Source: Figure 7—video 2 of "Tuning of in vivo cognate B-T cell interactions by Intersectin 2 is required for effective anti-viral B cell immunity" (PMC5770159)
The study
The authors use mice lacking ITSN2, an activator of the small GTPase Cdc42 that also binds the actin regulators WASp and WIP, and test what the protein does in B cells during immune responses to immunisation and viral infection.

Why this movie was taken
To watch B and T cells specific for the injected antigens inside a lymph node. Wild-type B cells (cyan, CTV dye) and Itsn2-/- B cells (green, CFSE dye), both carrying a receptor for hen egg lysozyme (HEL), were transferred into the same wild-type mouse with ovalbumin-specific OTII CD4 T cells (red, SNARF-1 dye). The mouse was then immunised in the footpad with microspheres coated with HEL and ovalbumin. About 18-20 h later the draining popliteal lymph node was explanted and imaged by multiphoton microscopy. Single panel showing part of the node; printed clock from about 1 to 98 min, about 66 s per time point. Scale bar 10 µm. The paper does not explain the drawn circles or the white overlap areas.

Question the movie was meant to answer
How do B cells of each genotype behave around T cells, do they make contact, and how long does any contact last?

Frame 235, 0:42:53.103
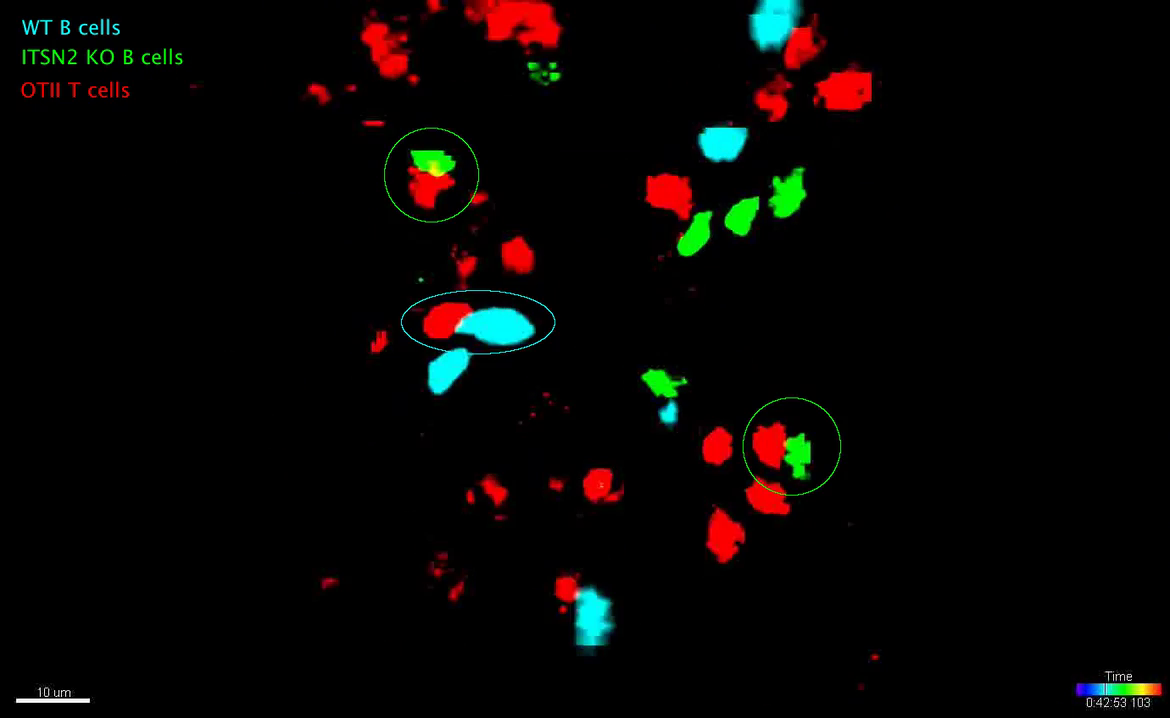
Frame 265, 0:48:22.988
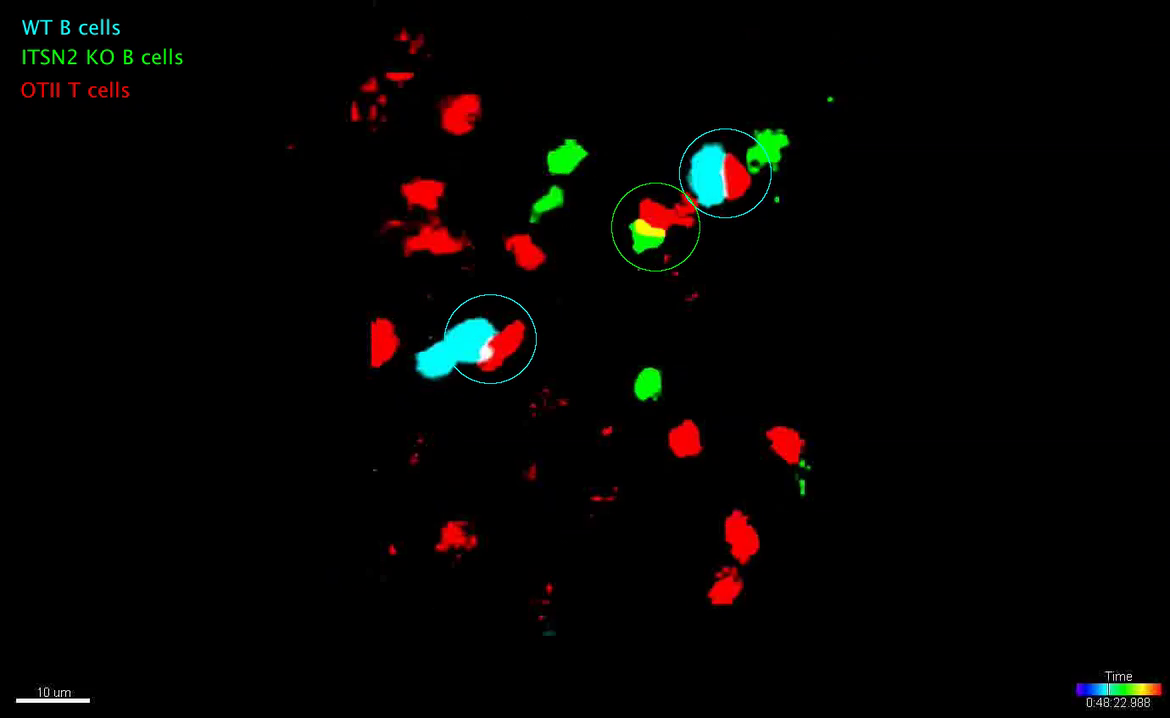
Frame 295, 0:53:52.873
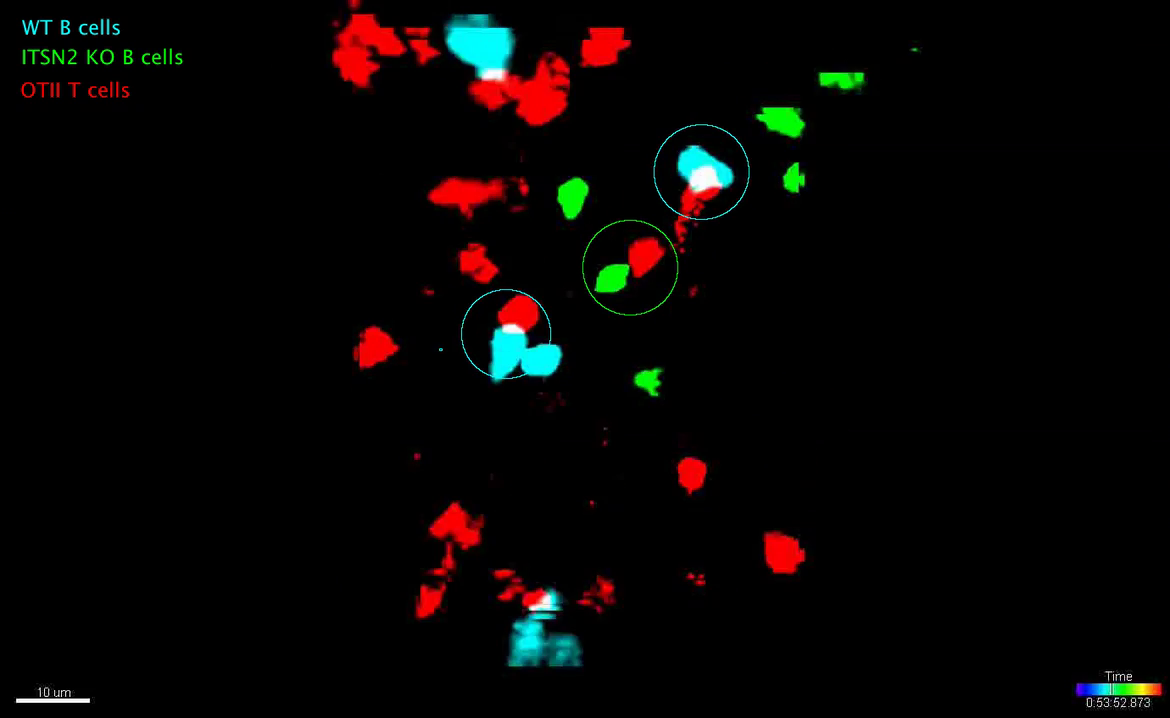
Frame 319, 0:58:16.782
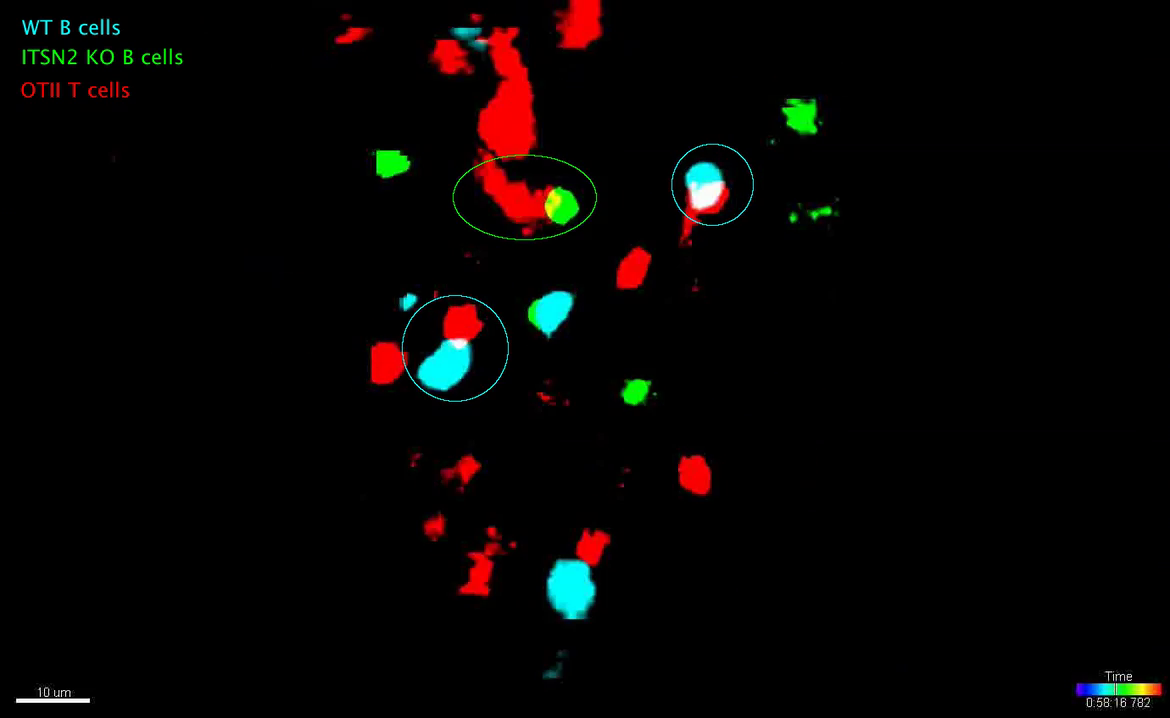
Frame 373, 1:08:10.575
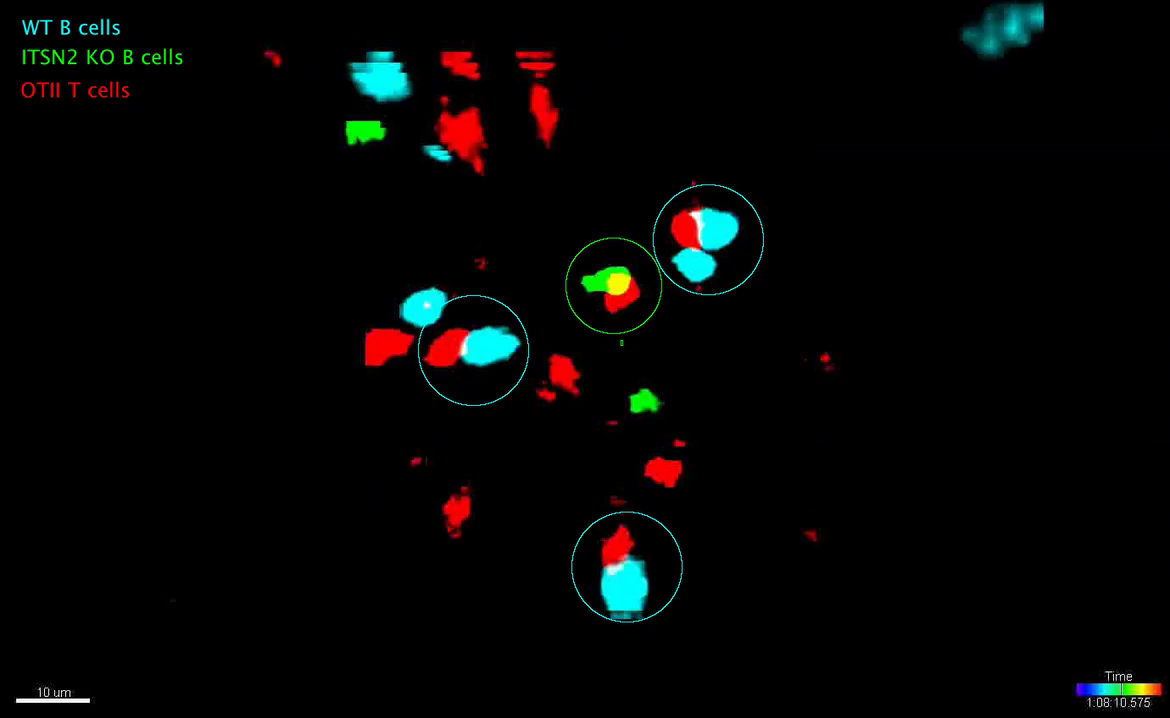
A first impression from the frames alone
A knockout B cell seems to return to the T cell it had left, after a wild-type B cell borrowed that T cell. Seen: the T cell left by the knockout at about 54-56 min stays almost in place. A wild-type B cell first overlaps the departing knockout (frame 319), then holds a T cell at that same spot (frames 338-353). The knockout stays against the wild-type cell's rear, and by frame 369 it overlaps a T cell at the same place while the wild-type cell has gone. Inference: positions are continuous enough that this may be one T cell and one knockout, so two contacts counted separately would be one interrupted relationship (about 44-54 min and about 65-69 min). In that case per-contact dwell time understates how long a knockout can draw help from one T cell, and the defect would be in holding on, not in re-finding a partner. T-B conjugates are known to be mobile and exchangeable. Return to a previous partner after a competitor leaves is not explained by the background.

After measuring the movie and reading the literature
A mutant B cell returns to its T cell
In one lymph-node movie a single B cell lacking ITSN2 left a T cell, a normal B cell touched that T cell for a few minutes, and the mutant cell then touched it again, which is no more often than cells that merely pass nearby would manage.

B cells need help from T cells, and the paper reports that B cells lacking ITSN2 hold T cells for less time. The first reader noticed one knockout B cell that seemed to leave a T cell, lose it to a wild-type B cell, and regain it.

The sequence is there, once. The knockout touches the T cell from about 45 to 54 min, moves to an edge gap of 62 px, and overlaps it again from about 65 to 68 min. A wild-type B cell overlaps it from about 60.5 to at least 62.7 min. The T cell moves 2-22 px per new image, with no other cell-sized T object within 70 px in frames 303-357. Small red fragments do lie nearer, one under the departing wild-type, and the view is a projection.

The swap itself is missing: the image at 1:03:46 copies the one before, leaving 132 s without data. Figure 7D probably supplies it. Its '49 min' panel, with knockout, T cell and wild-type together, fits this step better than any other in the movie. The fit is moderate: 5.4 px for five B cells, 15.0 px for all ten objects, against 16.4 px for the next best real image and 22.0 px for a typical image against its neighbours' midpoint. Four other panels match movie images closely: '64 min' is 49.5 min and '65 min' is 55.0 min. As labelled, the panels read as contact followed by release; in movie order they read as contact, separation and return.

The interpretation is weaker. Re-finding is not special on these counts: 1 of 9 knockout pairs met again after a 40-75 px gap, against 8 of 41 that had never touched. The wild-type did not displace the knockout, which had left about 5 min earlier, and it overlapped the T cell no longer than the knockout did in either bout. A defect in holding on is therefore not shown by this event. The likely cause is a slow T cell and a B cell that stays nearby; cause was not tested.

One caution remains. The paper measures contact with a 10 µm threshold and states no gap rule. By the printed scale this pair exceeds 10 µm at only three measured images, and that scale looks too small. Whether bouts were split or merged in Figure 7E cannot be told.

Mobile conjugates at the B-T border are established (PMC8528402). No open paper I found describes return to the same T cell, but Okada 2005 could not be opened. Repetition cannot be tested: the only other movie has no T cells.

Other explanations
1. Different T cell after the swap: for, 132 s gap and a small red fragment beside it under the departing wild-type; against, T area 919 then 954 px and a 2 px shift. About 7%.
2. Different knockout: for, hidden at frames 315-321; against, visible on both sides, and the other central knockout is seen separately, about 100 px below. About 5%.
3. Overlap in projection without contact in one or more bouts: for, one projected view; against, overlap persists for several images and the authors circled all three bouts. About 20%.
4. Directed return or memory of the partner: for, knockout sits 1 px from the wild-type at 327, 339 and 345; against, n = 1, no excess over untouched pairs, and it first came within 18 px of another T cell. About 10%.
5. Wild-type displaced the knockout: against, the knockout was 35 px away at frame 303, about 5 min before the wild-type touched T. Under 5%.
6. Holding defect shown by this event: against, wild-type overlap (3 real images) is no longer than either knockout bout. Not supported here.
Identity and mechanism rivals overlap, so these do not add to 100%.

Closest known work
PMC8528402 (opened in passages) is the nearest: OT-II T and MD4 B cells after HEL-OVA; it states that border conjugates are mobile, last tens of minutes to hours and are led by the B cell, citing Okada 2005 and Qi 2008. Passages read do not describe return to a former partner. Left as new: one described instance of return.
PMC5770159 (source, opened): shorter knockout contacts; return not stated.
PMC11263543 (opened in passages): review; T cells scan B cells; no return found.
PMC5165234 (opened in passages): nothing relevant found.
PMC1088047 (recalled id for Okada 2005): could not be opened, so partner exchange there is unchecked.
Searches found no report of a B cell returning to the same T cell; open papers' titles and abstracts only.

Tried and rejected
Automated returns: 4 knockout and 5 wild-type, but 8 of the 9 had gaps of 28 px or less, which mask flicker could give.
Wild-type at 15-40 px gaps re-contacted more after prior contact (6 of 8 against 14 of 29, p = 0.25): not significant, opposite in direction to the knockout result, repeated counts from the same pairs. No genotype claim is made.
The first draft called the figure fit as good as exact matches; the all-object test did not bear that out and it is narrowed. Panel positions were digitised by hand.
The 65 px gap at frame 321 was a wrong cell match.
The knockout sitting at the wild-type's rear is real in projection (1 px), but queueing is not shown.

